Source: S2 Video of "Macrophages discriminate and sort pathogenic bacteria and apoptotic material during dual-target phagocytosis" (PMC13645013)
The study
The authors mix the bacterium Pseudomonas aeruginosa (strain PAK) with apoptotic cells to make combined targets, called PA–AC clusters, give these to mouse or human macrophages, and image by confocal and live-cell microscopy how the targets are handled.

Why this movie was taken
It is part of the description of the clusters themselves, as the target that macrophages will later meet. The apoptotic cells are J774 mouse macrophage-line cells killed by short-wave UV and then kept 16 h in serum-free medium. Bacteria and apoptotic cells were incubated together for 1 h, at 15 bacteria per cell, before filming. Cyan: apoptotic cells labelled with Cell Trace. Red: P. aeruginosa expressing mCherry. Single panel; each frame is a maximum-intensity projection of a z-stack, so depth is flattened. The printed clock runs from 00:00 to 19:23 min over 161 frames (about 7 s apart if evenly spaced). Scale bar 2 µm.

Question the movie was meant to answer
How do individual bacteria behave relative to the apoptotic cells over about 20 min, after the clusters have formed?

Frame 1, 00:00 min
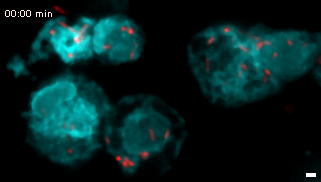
Each target pairs a corpse with a living partner. The J774 cells, UV-killed and then held 16 h without serum, should no longer crawl or engulf, so movement here should come from the bacteria, from drift or from passive breakdown of the corpses. P. aeruginosa is a rod that swims with one polar flagellum and can attach and twitch with type IV pili. Other work shows that it binds apoptotic and also necrotic cells readily; those corpses expose phosphatidylserine, but masking it cut bacterial uptake by the epithelium without significantly changing total bacterial association, so the binding partner is open [PMC5158079]. The movie asks whether bacteria, after 1 h together, stay fixed, move over the corpse, or leave and arrive.

The clusters have already formed: nearly all mCherry bacteria overlie corpses. One rod lies just off the upper-left corpse and could be free or tethered. Most sit singly, but several are packed together at the lower margin of one corpse, either from repeated attachment at a favourable site or from local division. Rods about 2 µm long probably lie flat, while round spots may be bacteria standing on one pole. The corpses differ in Cell Trace brightness, and several have hollow, lacy cytoplasm, consistent with advanced apoptosis. Because depth is flattened, a bacterium over a corpse could be on, under or inside it, and one frame cannot show which bacteria are moving.

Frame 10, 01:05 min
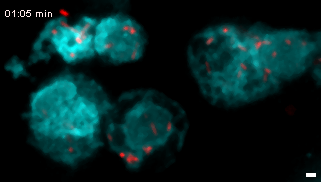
The bacteria are mostly staying put on their corpses: over about a minute none clearly swims off, arrives or travels across a surface. The clearest movement belongs to the lower corpse beside the large bright one. It shifts by roughly 1 µm and turns about 4°, and its scattered rods and the packed group at its margin shift and turn with it, keeping their spacing. Bacteria sliding independently would not do this, so they are probably firmly attached or held inside. The corpse itself is probably being moved passively, though flagella of attached bacteria could contribute a push.

The rod just outside the upper-left corpse behaves differently. Its outer end draws in while the end nearest the corpse stays almost in place, so it looks shorter and brighter, as expected of a rod tilting toward the viewing axis. That suggests a bacterium tethered by one pole rather than one lying free in the medium. Flagellum, pili or simple Brownian pivoting could each drive the tilt.

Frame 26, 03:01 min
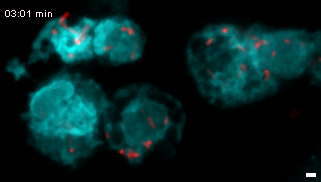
Most bacteria remain anchored, but one at the edge of the upper-left corpse is coming into closer contact. This rod swings progressively through roughly 70–90°: its formerly outer end dips toward the corpse while the other end moves little, and by 03:01 it meets a rod already there, almost end to end. The steady turn in one direction over about two minutes is unlike the rapid spinning known for flagellum-tethered bacteria. Pilus retraction or added surface contacts probably draw it in, though passive swivelling remains possible. The end that dipped was not the one I took as tethered, so the attachment point is uncertain.

In the large right-hand corpse, a rod in the hollow region turns and shifts about 1.5 µm while its neighbours barely move. This suggests looser attachment or local movement of the corpse's interior. The lower corpse keeps rocking, another 1 µm or so, carrying its bacteria along and strengthening the case for firm retention.

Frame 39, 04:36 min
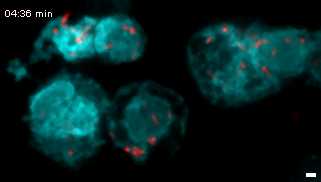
The population now shows two states: attached bacteria stay put while a free one passes through. At 04:07 a bacterium appears in the open medium below the corpses as a faint, broken trail about 10 µm long with a bright end, absent 7 seconds either side. It probably swam or was carried by flow during the z-stack, and a swimming cell would mean that flagellar motility survives outside the clusters. It does not visibly touch a corpse.

The lower corpse moves another 1 µm and turns about 3–4° in the same sense at its margins and interior, keeping the layout of its bacteria; this again fits passive motion with firmly held passengers. The rod at the upper-left corpse keeps its end-to-end contact, so the earlier swing has largely stopped, as expected if further contacts formed.

In the right-hand cluster, a hooked figure near the lower junction straightens. A single rigid rod should not bend like this, so it is probably two touching bacteria or a dividing pair: a bright, compact one, likely near upright, and a dimmer one that swings around it. Near the far edge, a faint bacterium becomes bright, through tilting or a new arrival; the projection cannot separate these.

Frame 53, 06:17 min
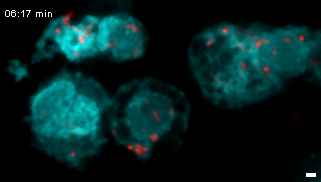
Attachment is holding: over this interval, no bacterium clearly leaves or joins a cluster. The lower corpse keeps turning slowly, about 2° with a shift of under 1 µm, and its single rods and packed group move with it as one, again fitting firm retention on a passively moving body.

Retention still allows pivoting. Near the lower junction of the right-hand cluster, the bright, compact bacterium holds its place while the dimmer one beside it shortens, mostly after about 05:50, probably by tipping up on a fixed contact; this argues against steady progress toward flat attachment. At the upper-left corpse, the outer rod swings its free end slightly while its inner end keeps its contact.

One rod in the hollow, lower part of the large right-hand corpse is less constrained: it moves about 1 µm relative to its neighbours, mostly after 05:41. That late, short shift could be pilus-driven, or remodelling of loose corpse material. A faint, isolated mCherry spot in the medium moves only about 0.4 µm, so it may be a bacterium resting on or near the dish.

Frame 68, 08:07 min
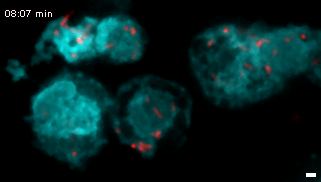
The bacteria remain held on their corpses through nearly two more minutes, with no clear arrival or departure. The lower corpse shifts by just under 1 µm and turns a further 2–4°, and its rods and packed group follow with their layout intact. The upper-left pair drifts about 0.4 µm in another direction and also carries its bacteria, so corpses move separately while attachment holds, as expected of passive drift. Small Cell Trace fragments cross the medium below at 07:08 and 07:23, showing that loose apoptotic debris moves freely there.

The outer rod at the upper-left corpse keeps its inner end against the corpse while its free end barely moves, so it looks slightly longer, consistent with tethering at the inner pole.

In the right-hand cluster, one central rod lies obliquely against a neighbour until about 07:52, then turns some 10–15° and shifts about 0.5 µm by 08:07, while the neighbour stays still. Release of one contact or a pilus pull could cause such a late move, though interior remodelling is possible. The touching pair near the lower junction, compact at about 06:40, looks slightly longer again, supporting reversible tilting on a retained contact.

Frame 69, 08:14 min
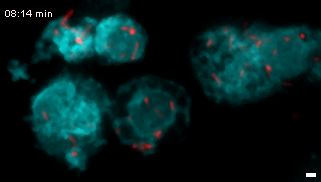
The clusters probably did not reorganise in these 7 s; the imaged depth most likely shifted, exposing bacteria held at other levels of the corpses. Cell Trace texture changes in every corpse at once while outlines barely move, which separate dead cells would not do together. Rods sharpen in the large bright corpse, which had looked nearly empty, and along the edge of the upper corpse beside it, while the central rod of the lower corpse fades almost in place. I would not count these as arrivals or losses. They suggest bacteria are spread through the corpses' depth, so single views underestimate the load, and some earlier brightening or shortening read as tilting may have been focus.

Bacteria visible at both moments, including the lower corpse's packed group and the upper-left end-to-end pair, hold their places, so retention still stands. At the bottom of the bright corpse, a bacterium overlies a lobe now clearly seen, probably an apoptotic bleb. A rod newly visible just below the right-hand cluster could be attached or passing.

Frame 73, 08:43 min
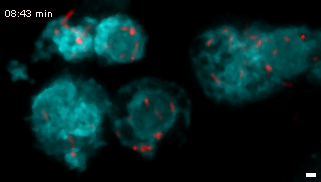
The bacteria mostly stay held at the newly exposed depth: over 29 seconds none clearly joins or leaves a corpse. The rods revealed at 08:14 in the large bright corpse, at its bleb and along the upper corpse's edge remain visible in place, which fits bacteria that were already there better than a burst of arrivals. The rod just below the right-hand cluster also barely moves, so it is probably attached or tethered rather than passing, as I had left open.

One bacterium may be shifting. In the right-hand cluster, the central rod, faint at this depth, seems to move nearly 1 µm away from the neighbour it had lain against, while that neighbour stays in place. It is too dim here to follow with confidence.

The lower corpse drifts only about 0.3–0.5 µm and carries its scattered rods and packed group with it, continuing the slow passive motion.

By contrast, a small Cell Trace fragment appears in the medium beside this corpse at 08:28, moves about 2 µm by 08:36 and is gone by 08:43. It carries no visible mCherry and is probably loose apoptotic debris drifting through, so unattached material can move quickly here while most clustered bacteria stay put.

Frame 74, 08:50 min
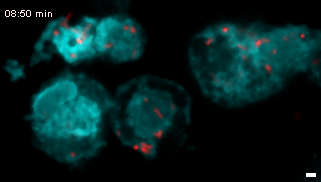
The clusters probably did not change their load in these 7 seconds. The imaged depth appears to have swung back, reversing much of the 08:14 change. In the large bright corpse the newly exposed rods fade together and the presumed bleb dims, while the central rod of the lower corpse sharpens again almost in place. Bacteria on separate corpses would not disappear and return in this matched way by detaching and reattaching, so the reversal supports bacteria held at several levels on or within each corpse.

The return to the earlier depth exposes one real change. The central rod of the right-hand cluster now lies about 2 µm from where it was at 08:07, close to the rod above it, while its former neighbour has not moved. It has probably crept along or through the corpse; 2 µm in about 45 seconds is within reach of pilus-driven twitching, whose median inside epithelial cells is about 0.07 µm/s [PMC6703432], but yielding corpse material could also carry it.

The rod just below the right-hand cluster is also lost from view. Because it appeared and vanished with the depth changes, it most likely remains attached out of range, though departure cannot be excluded. New spots, such as one at the lower margin of the upper-left corpse, are likewise poor evidence of arrival.

The lower corpse's packed group stays visible and in place, so retention still stands.

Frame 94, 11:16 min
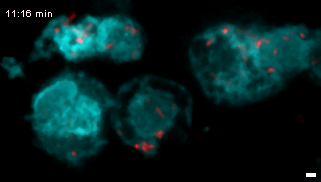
The bacteria remain attached through another 2.5 minutes with no clear arrival or departure, although some still pivot. The imaged depth now looks steadier, making this a fairer test of retention. The lower corpse makes its first clear slip backward: at 09:20–09:27 it turns about 6° against its slow earlier rotation, fast enough to smear its bacteria within one z-stack, then resumes the old direction and ends within about 1° and 0.4 µm of its 08:50 position. Its rods and packed group follow both ways with their layout intact, so attachment survives a sudden jerk.

Near the lower junction of the right-hand cluster, the touching pair swings crosswise by about 10:03–10:25, when two parts can be seen end to end; one part then fades, and by 11:16 a single compact bacterium dominates, displaced by about 0.7 µm. That again suggests pivoting on flexible contacts, one cell probably tipping or passing out of range.

The outer rod at the upper-left corpse gradually shifts about 0.7 µm, mostly after 10:03, and a faint gap opens between it and its inner partner. Their end-to-end contact may therefore be looser than I suggested; drift or pili could move the rod, although tilting of the dimmer partner could also produce the gap.

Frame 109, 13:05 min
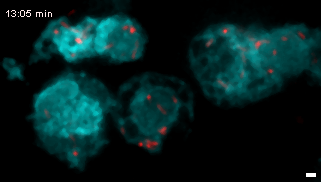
The bacteria remain retained, but the outer rod at the upper-left corpse is loosening. Between about 12:06 and 12:28 it dims sharply and moves outward by roughly 1 µm, while its inner partner brightens and looks longer. This further weakens my earlier reading of a stable end-to-end contact. A dark gap of about 1 µm now separates it from the Cell Trace rim, yet it stays beside it, so it may be held by an unlabelled tether or by the dish.

A free bacterium also passes: at 12:57 a bright rod lies where the large bright corpse meets the lower one, absent 7 seconds before and after. It touches both in projection without staying, so meeting a corpse does not guarantee capture.

In the hollow right-hand corpse, the mobile rod turns about 20° and shifts some 1 µm between 12:06 and 12:36, again with its neighbours nearly still.

A depth shift explains other changes. Bacteria brighten in the large bright corpse, the upper corpse's edge and the lower corpse, while the isolated spot in the medium fades. Several of these sites showed rods at 08:14, which again suggests bacteria held at several levels, not new arrivals.

The lower corpse moves about 1 µm and turns some 3–5°. Its packed group and scattered rods follow as one, so passive motion still does not dislodge them.

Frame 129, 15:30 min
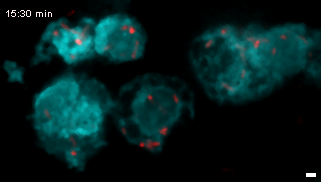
Most bacteria are still retained, but one is lost from view. The bacterium at the lower junction of the right-hand cluster fades from 13:27, is nearly gone by 13:48 and has not returned by 15:30. Its neighbours keep their brightness, so a general depth shift explains the loss poorly. It fades almost in place over about 20 seconds rather than moving away, so tipping or sinking out of range is at least as likely as detachment.

The rod in the hollow right-hand corpse keeps creeping, another 1 µm or so along the lower side of the hollow beyond the corpse's own slight turn. Twitching or yielding corpse material could carry it.

The lower corpse drifts about 0.9–1.4 µm toward the upper corpses and turns about 5° by 15:08, then swings back by 15:30, mostly within 15 seconds. Its bacteria follow both ways, as expected of firm attachment. The late fading of its central rod coincides with altered Cell Trace texture in other corpses, so it is probably a depth shift.

The outer rod at the upper-left corpse stays about 1 µm clear of the labelled rim without drifting off, so something still holds it. A faint mCherry streak appears in the medium below the clusters at 15:30, probably a passing free bacterium; nothing links it to the missing one.

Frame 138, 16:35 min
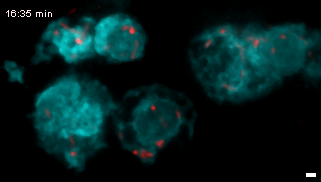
The lower corpse makes its largest move so far, reversing the direction of its slow earlier rotation, and its bacteria still stay with it. It swings back about 12° and carries its bacteria roughly 1–3 µm, while the other corpses barely move. Counted from the furthest turn at 15:08, the return is about 17°. Distances between its scattered rods and packed group hardly change, so attachment survives a faster, larger displacement than before.

The side facing the large bright corpse moves least and the far side most, placing the pivot close to where the two corpses meet. They probably adhere there, so the corpse is hinging. It slips in steps of about 5–8°, mainly at 15:44–15:52 and 16:14–16:28, as at 09:20, whereas its earlier advance was gradual; weak contacts that hold and then slip would give this pattern. Fluid motion or pushing by attached flagella could drive it; neither is shown. Doubled bacteria on this corpse at 15:44 are motion during the z-stack, not division.

The outer rod at the upper-left corpse remains just clear of its rim. The streak in the medium is gone by 15:37, consistent with a passing free bacterium. The bacterium lost from the right-hand cluster's lower junction has not clearly returned.

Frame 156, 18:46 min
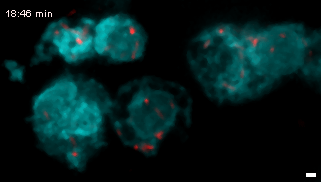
The lower corpse hinges forward again, recovering about 9° of the turn it had just lost and carrying its bacteria roughly 0.6–2.3 µm, yet its rods and packed group keep their layout. Most of the turn comes between 17:19 and 18:24, gradually rather than in slips. The rod facing the large bright corpse moves least, supporting a pivot where the two dead cells meet. The bright corpse also turns slightly in the same sense, as adhesion would predict, although shared fluid motion remains possible.

At the upper corpse beside the upper-left one, the short mCherry extension next to a bright spot shrinks after 17:19 and is gone by 17:41, while other rods stay visible. One rod probably tipped upright on a retained pole, but a second bacterium could have left or tilted out of range.

Elsewhere bacteria mostly hold their places, including the outer rod beside the upper-left corpse. The bacterium lost from the right-hand cluster's lower junction has not returned; detachment remains possible, but so does a lasting tilt out of range. So retention remains the rule, with local pivoting and no proven release.

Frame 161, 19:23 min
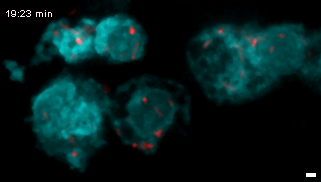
A free bacterium passes between the clusters while most attached ones stay in place. It is not visible at 19:01. At 19:08 it appears as a doubled streak at the lower margin of the upper-left corpse, probably because it moved during the z-stack. It then crosses the gap and by 19:23 lies at the edge of the large bright corpse, near the lower corpse. It covers about 3–4 µm per 7 seconds, far below the 30 µm per second or more measured for swimming P. aeruginosa [PMC6759568]; Brownian motion, drift or hindered swimming could explain this. The spot already at that margin of the upper-left corpse remains, so it more likely came from out of range than detached there. Whether it now binds cannot be judged.

On the same upper-left corpse, one arm of the crossed rods swings from upright toward crosswise between 18:53 and 19:15 while the rods beside it stay still, so single bacteria can still pivot or be displaced late on. By 19:23 two overlapping rods seem to lie there, the second either separated from the first or newly in range.

The lower corpse shifts about 0.4 µm and turns about 1°, carrying its bacteria with it. Over the whole movie, most bacteria are held on or within their corpses and can pivot locally, a few creep by micrometres, and no release is proven.

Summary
The clusters behave as dead carriers with bacterial passengers. UV-killed J774 corpses move passively, while *P. aeruginosa* mostly stays held on or within them, some pivoting and a few creeping locally. The lower corpse shows retention best: it turns slowly to about 30° by 15:08, slips back about 17° by 16:35, then recovers, ending about 23° from its start. Its packed group and edge rod travel 5–6 µm in all, yet most spacings between its bacteria change by under 0.4 µm and none by more than 0.8 µm. Sudden slips (09:20, 15:15–15:23, 15:44–15:52, 16:14–16:28) dislodge none of them. The outer rod at the upper-left corpse swings inward by 03:01 and moves about 1 µm outward by 12:28, but stays nearby.

The exceptions are few. A bacterium at the right-hand cluster's lower junction fades in place at 13:27–13:56, by tilting out of range or leaving. Bacteria pass through at 04:07, 12:57, 15:30 and 19:08–19:23. The joint changes at 08:14 and 08:50 are probably depth shifts that reveal bacteria at several levels. What binds the bacteria was not tested; in other work, masking phosphatidylserine did not significantly change total bacterial association [PMC5158079].

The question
The movie answers this partly. Most individual bacteria remain associated with their apoptotic cell for about 20 minutes and follow its movements; the lower corpse at 00:00, 06:17, 15:30 and 19:23 shows this clearly. Some pivot, as at the upper-left corpse (00:00–03:01, 18:53–19:15) and the touching pair at the right-hand lower junction (03:01–11:16). At least two relocate by micrometres within the right-hand cluster. No release is proven, and the fading at 13:27–13:56 is only a candidate. Free bacteria pass by, one touching two corpses in projection at 12:57 and gone 7 seconds later, but no new stable attachment is clearly seen. The projection cannot separate bacteria on the surface from those underneath or inside, and depth shifts blur arrivals and losses. The movie does not identify the adhesin or show whether each bacterium is alive.

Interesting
1. Two rods in the right-hand cluster relocate while neighbours barely move. One travels about 6 µm along the lower side of the hollow region between 00:00 and 15:30 (about 5 µm after allowing for the corpse's own turn), then stops. Its average of about 0.006 µm/s is more than tenfold below the median twitching speed inside epithelial cells, 0.07 µm/s [PMC6703432], so yielding corpse material or strongly hindered twitching is likelier than free twitching. The other, central rod moves about 2 µm between 08:07 and 08:50, close to that speed. I have good confidence in the first path, moderate in the second, because a depth shift interrupts it, and low in the cause. Test: pilus-deficient *pilA* or *pilT* mutants, plus antibody staining of unpermeabilised clusters to separate outside from inside bacteria.

2. Several rods tilt or swing reversibly, suggesting attachment near one pole, perhaps an early, weak stage of binding. I have moderate confidence, since focus explains some changes. Test: fast 3D imaging of flagellar and pilus mutants, with flow to measure detachment.

3. The lower corpse hinges near its contact with the bright corpse, advancing gradually and slipping back in steps of about 5–8°. This suggests dead cells held together by weak contacts. Confidence is moderate for the hinge, low for its cause. Test: corpses with and without bacteria, killed bacteria, and tracer beads to measure flow.

